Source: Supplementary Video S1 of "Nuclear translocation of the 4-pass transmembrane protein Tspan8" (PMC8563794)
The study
The authors express tagged Tspan8, a tetraspanin protein with four transmembrane domains, in cultured human breast cancer cells (MDA-MB-231) and study where in the cell it is located and what controls this.

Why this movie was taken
It is part of the basic description of where the tagged protein is in living cells, with no inhibitor or knockdown mentioned. MDA-MB-231 cells express Tspan8-mCherry (red, labelled "Tspan8"), which reports the position of the tagged protein. There is no separate marker for nucleus or membrane. Single panel, confocal microscopy, described as taken at the nuclear focal plane. The main text cites the movie alongside Z-stack live imaging, but the printed clock indicates a time-lapse: it runs from about 1:01 to 18:01 (read as h:min) over 35 frames, so about 30 min per frame. What time zero refers to is not stated. Scale bar 5 µm.

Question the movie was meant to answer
Where in the cell is the Tspan8-mCherry signal, and does its distribution change over the hours filmed?

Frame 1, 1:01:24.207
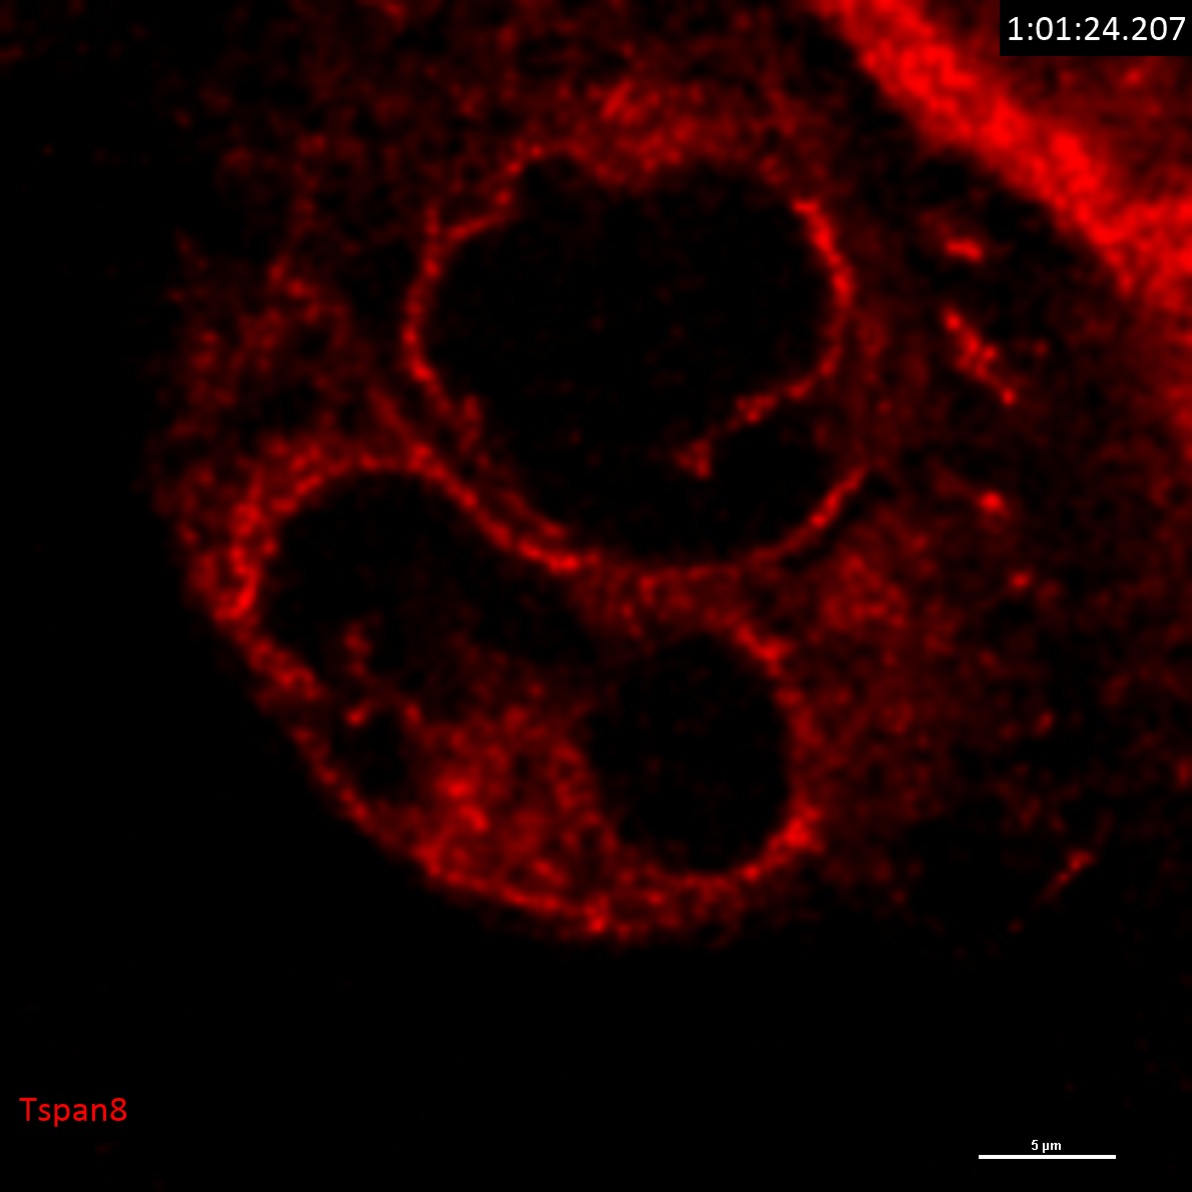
Tspan8 is a tetraspanin, a protein that crosses the membrane four times. It is normally made and folded in the endoplasmic reticulum, then passes through the Golgi to the plasma membrane and endosomes, where tetraspanins organise partners such as integrins. Because the ER is continuous with the outer nuclear membrane, newly made protein can also spread around the nucleus. The movie asks where tagged Tspan8 resides in living MDA-MB-231 cells, and whether that changes over hours.

At this point the tagged protein occupies much of the cell's membrane system. It forms a mottled cytoplasmic meshwork, probably ER and vesicles, and follows the cell's outer edge. It also outlines large dark compartments: one about 15 µm across, which fits a nucleus, and smaller ones below it that could be further nuclei, lobes of one nucleus or vacuoles. Without a nuclear marker I cannot tell which. A Tspan8-lined strand reaches into the largest compartment, as an infolded nuclear envelope would, though it could also separate two adjoining compartments. The interiors hold little signal, so most detectable Tspan8 is at membranes rather than in the nucleoplasm. The rim alone cannot separate nuclear envelope from closely apposed ER. A neighbouring cell carries a much brighter Tspan8 band, suggesting uneven expression or a thicker stack of membrane there.

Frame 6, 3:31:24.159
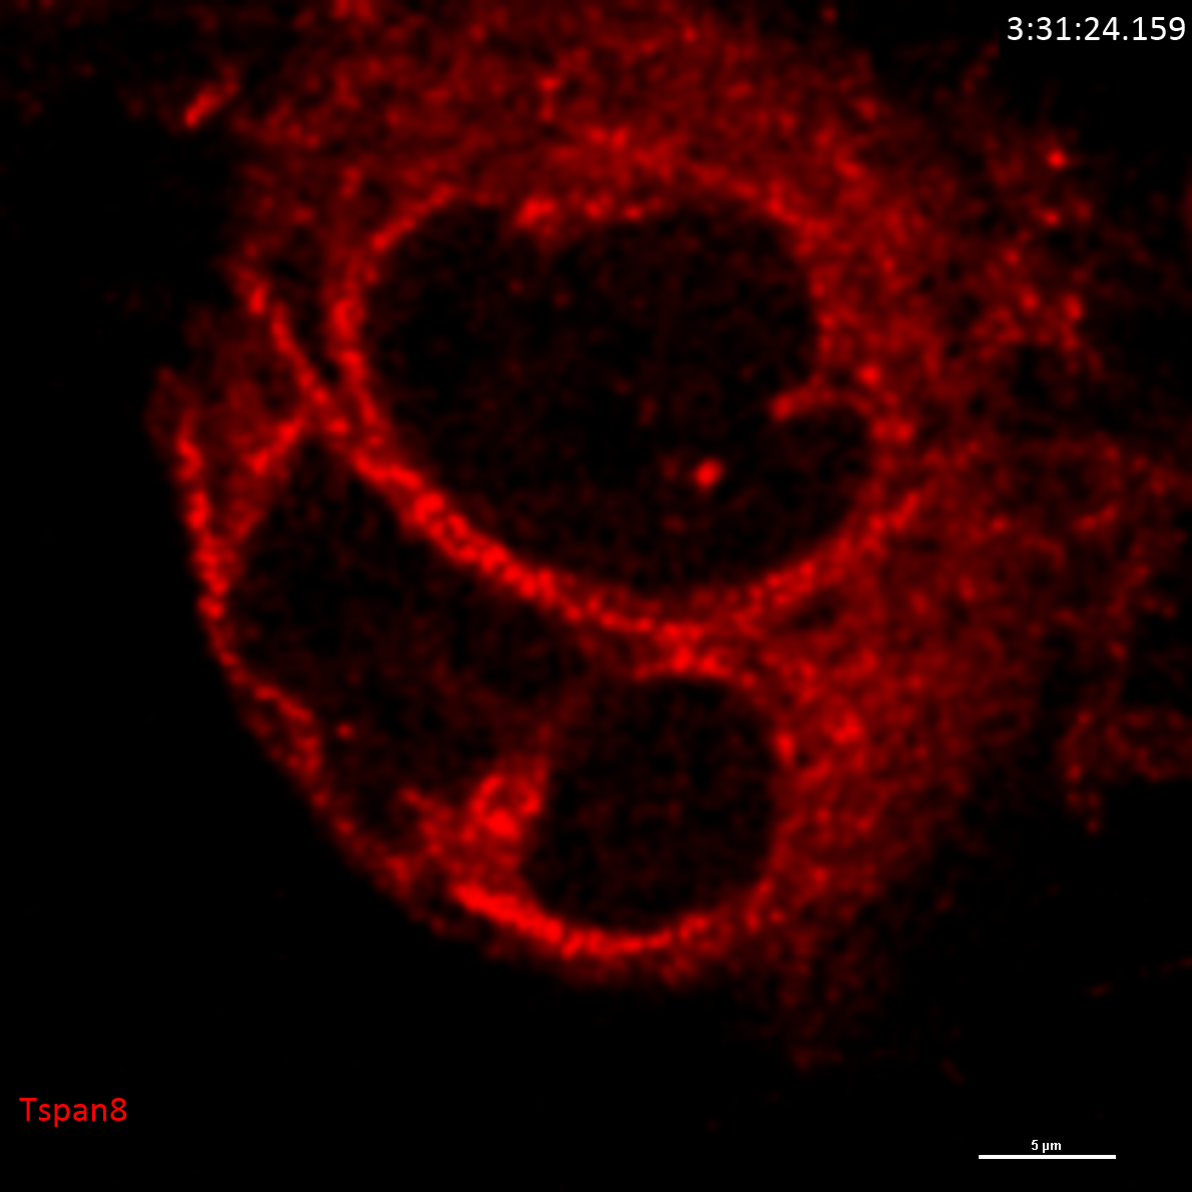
The membrane fold inside the largest compartment loses its middle in this optical section. The Tspan8-lined strand is still nearly continuous at about 2:01, but from 2:31 only a short stub remains at the rim, with a separate spot in the interior that persists for an hour. This favours an infolding of one nucleus over a wall between two compartments. The spot is probably a tubular part of the fold cut in cross-section, as in the nucleoplasmic reticulum of other cells. The fold may have shortened or tilted out of the plane; a detached membrane remnant is also possible. The opposite indentation deepens until about 2:31, then becomes shallower, and the compartment broadens from about 16 to 19 µm, so the nucleus is probably being reshaped, or the section through it has shifted.

Tspan8 stays strongest at the rims and in the cytoplasmic meshwork, which looks denser around the nucleus. The interior is still dim, but no longer empty: it rises from about 2% to about 9% of the adjacent cytoplasmic signal. This could be a little Tspan8 or freed mCherry entering the nucleoplasm, or light from membrane above and below. The bright neighbour leaves the view by 2:31, shows an edge again at 3:01 and is gone by 3:31, consistent with these cells' motility.

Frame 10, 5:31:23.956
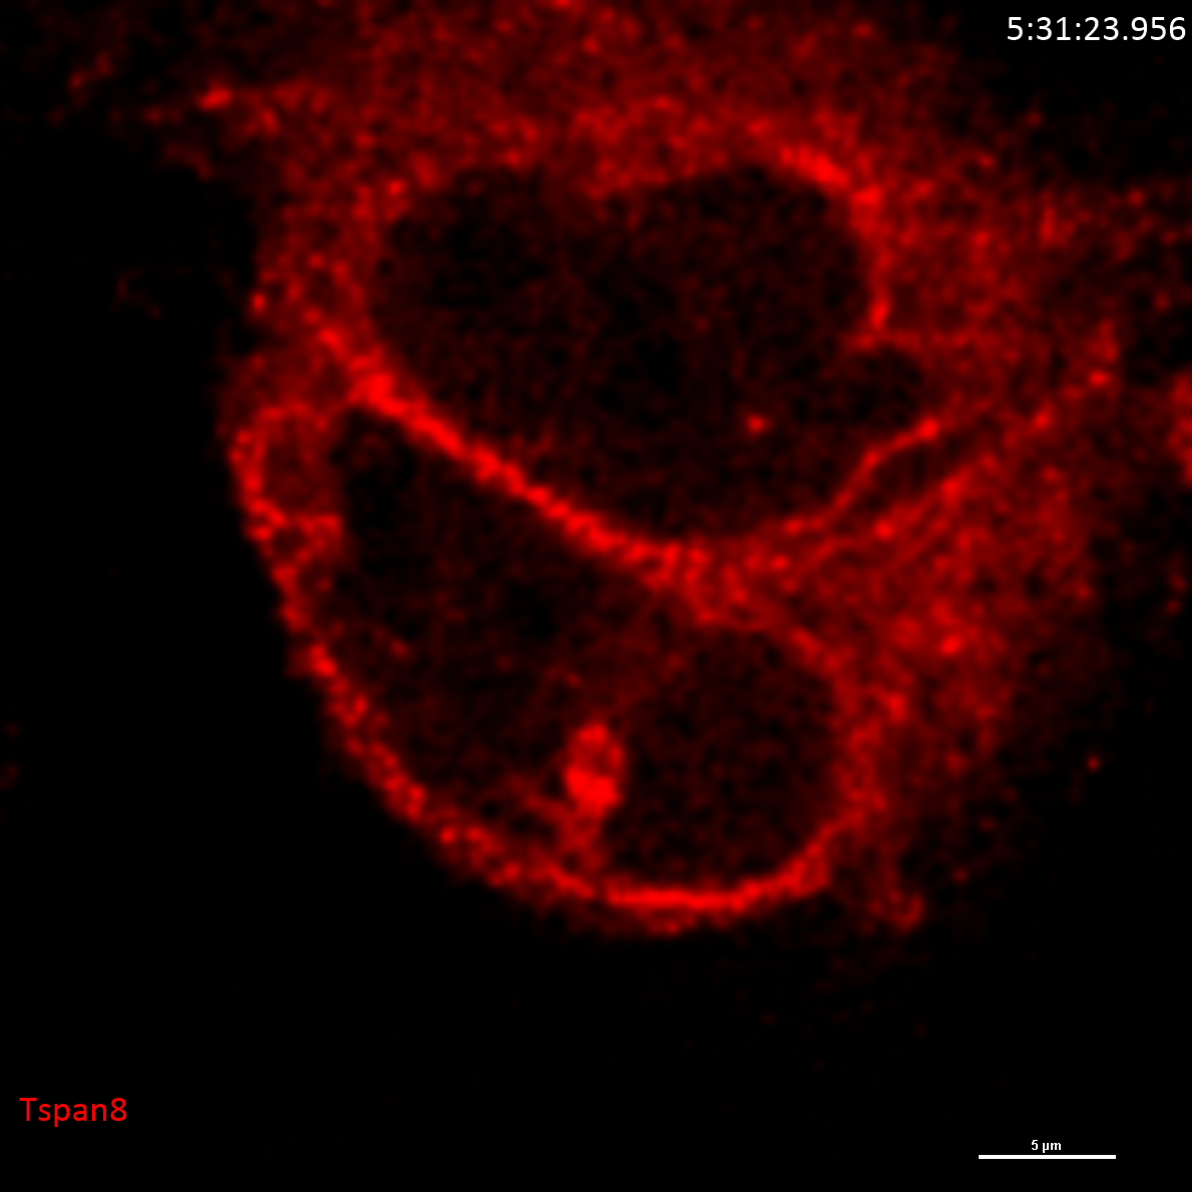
The interior of the upper compartment takes on a weak, diffuse Tspan8-mCherry signal, about 15–18% of the adjacent cytoplasm by 5:01–5:31, while the cytoplasm itself barely changes. Two darker patches stand out within it from 4:31, as nucleoli would if they excluded a weak nucleoplasmic signal. That supports calling the compartment a nucleus. Out-of-focus membrane could add to the haze, but alone it should veil the patches too.

The lower compartments now look like one large, lobed compartment, probably a nucleus with a deep infolding. At 3:31 a faint Tspan8 haze still joined the broad wedge to the opposite wall. From 4:01 dark interior runs past its tip, and by 5:31 the wedge has narrowed to a stalked knob, about 2 µm wide, attached to the outer rim. It probably holds cytoplasm and ER pushed into the nucleus, although a changing section could also narrow it.

The spot in the upper nucleus persists throughout, fitting a stable membrane tubule better than a passing vesicle.

A Tspan8 layer separates the two nuclei and continues from 4:31 as a line through the cytoplasm toward the cell edge. This could be an ER sheet or the border between two touching cells, so a binucleate cell is not established. The rims and cytoplasm remain brightest.

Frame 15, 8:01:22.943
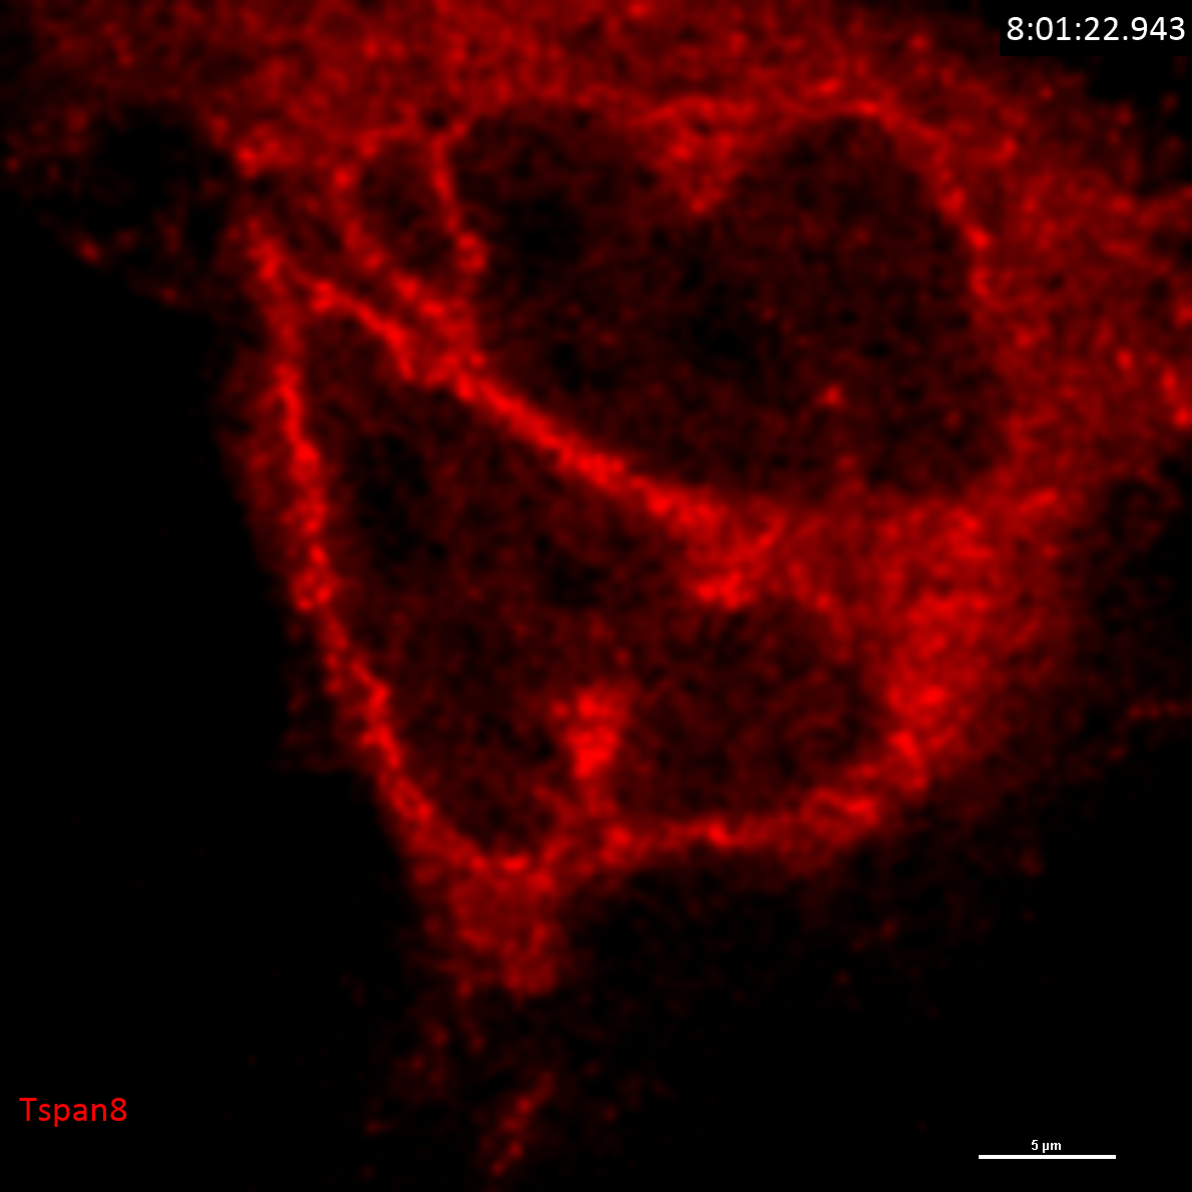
The cell changes shape abruptly at the end of this interval, and its nuclei seem to deform with it. Until 7:31 the lower nucleus keeps a rounded outer side. By 8:01 a Tspan8-containing protrusion extends from the cell edge there, with a faint strand beyond, and the adjacent rim is drawn into an angular corner. Cytoskeletal pulling on the nucleus could explain this, though a shifted section could contribute.

Both nuclear interiors keep gaining diffuse Tspan8-mCherry, the upper one reaching roughly a third of the adjacent cytoplasm. The two dark patches in the upper nucleus persist and a similar pair shows in the lower one by 7:31, so a weak nucleoplasmic signal around nucleoli is the likelier reading; freed mCherry would look the same.

The stalked knob stays attached for all 2.5 hours, its stalk thinnest at 7:31, which supports a stable infolding. The upper nucleus's outer notch deepens from about 7:01, and by 8:01 a Tspan8-lined partition marks off a small side lobe, probably another envelope fold.

The layer between the nuclei runs on at 6:01 and 6:31 as a thin line to the far cell edge, at 6:31 beside a separate rim around the upper nucleus. Two touching cells would explain this well; an ER sheet is less likely to reach the edge. Dense cytoplasm hides that end by 8:01.

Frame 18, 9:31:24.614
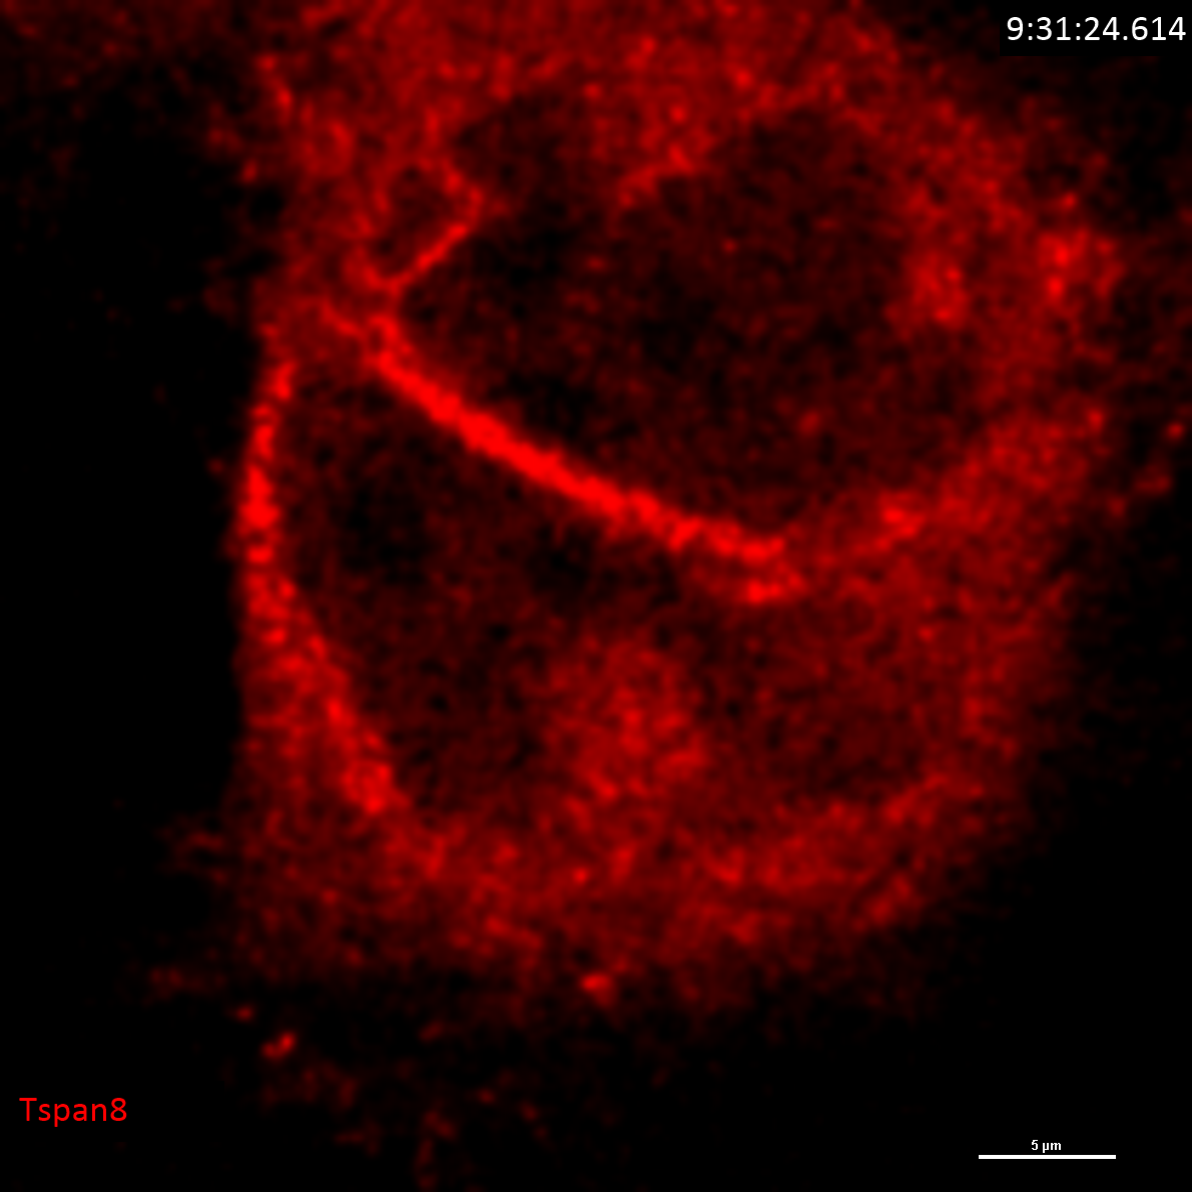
The cell withdraws its pointed protrusion and rounds out its lower side. By 8:31 the protrusion is gone and a broader Tspan8-containing cytoplasmic margin replaces it. Thin Tspan8-positive strands outside this margin at 8:31 and 9:01 are probably filopodia or retraction fibres.

The lower nucleus probably relaxes or tilts as the pull eases: its angular corner is lost, and its outer rim spreads into a haze. The knob widens from 8:31 and becomes a diffuse patch about 5 µm across by 9:31. The layer between the nuclei stays sharp, so simple defocus is unlikely. Sloping membrane and ER entering the section would explain the haze at the rim and knob. They do not readily explain the weaker signal throughout both nuclear interiors, which holds at the raised level while the paired dark patches stay distinct in each. That pattern still fits some Tspan8-mCherry, or freed mCherry, in the nucleoplasm.

The dividing layer condenses into one thin line, and at 9:01 it runs on almost to the far cell edge, as it did at 6:01–6:31. This supports a border between two touching cells. The upper side lobe shrinks, but its partition persists.

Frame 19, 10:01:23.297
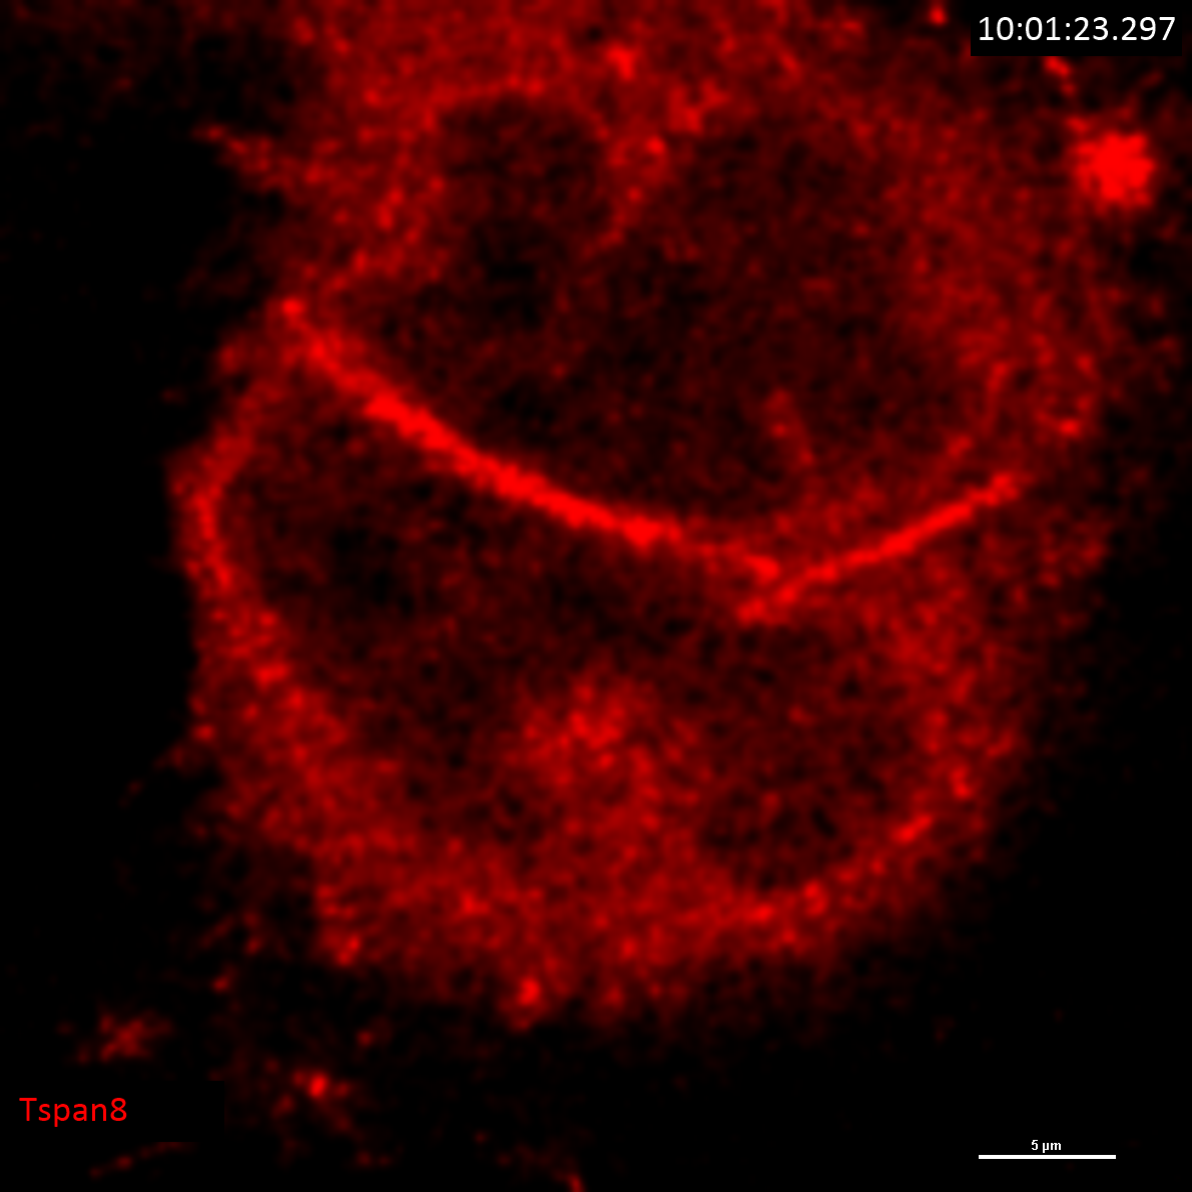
The two nuclei now look more like those of two touching cells than of one binucleate cell. The Tspan8 layer between them sharpens into a line crossing nearly the whole cell body, with a small overlapping step where two segments meet. Toward one end it leaves the curved rim of the upper nucleus and runs through cytoplasm. At the other it reaches the outer edge, where the lower side bulges out about 2 µm. Two apposed plasma membranes, both carrying Tspan8, would explain this better than ER sheets or nuclear envelopes alone, though a membrane marker is needed to settle it.

The upper nucleus loses its side-lobe partition as that flank smooths, so this fold probably flattened or left the section. The opposite notch remains, and a short strand lies near the rim where the interior spot was, fitting a membrane tubule. The lower nucleus keeps its diffuse patch. A Tspan8-rich body about 3 µm across appears at the far edge; its origin is unclear. The nuclear interiors do not change much in this half hour, but they are no longer empty: the upper one carries about 40% of the adjacent cytoplasmic signal, around still-dark nucleolus-like patches.

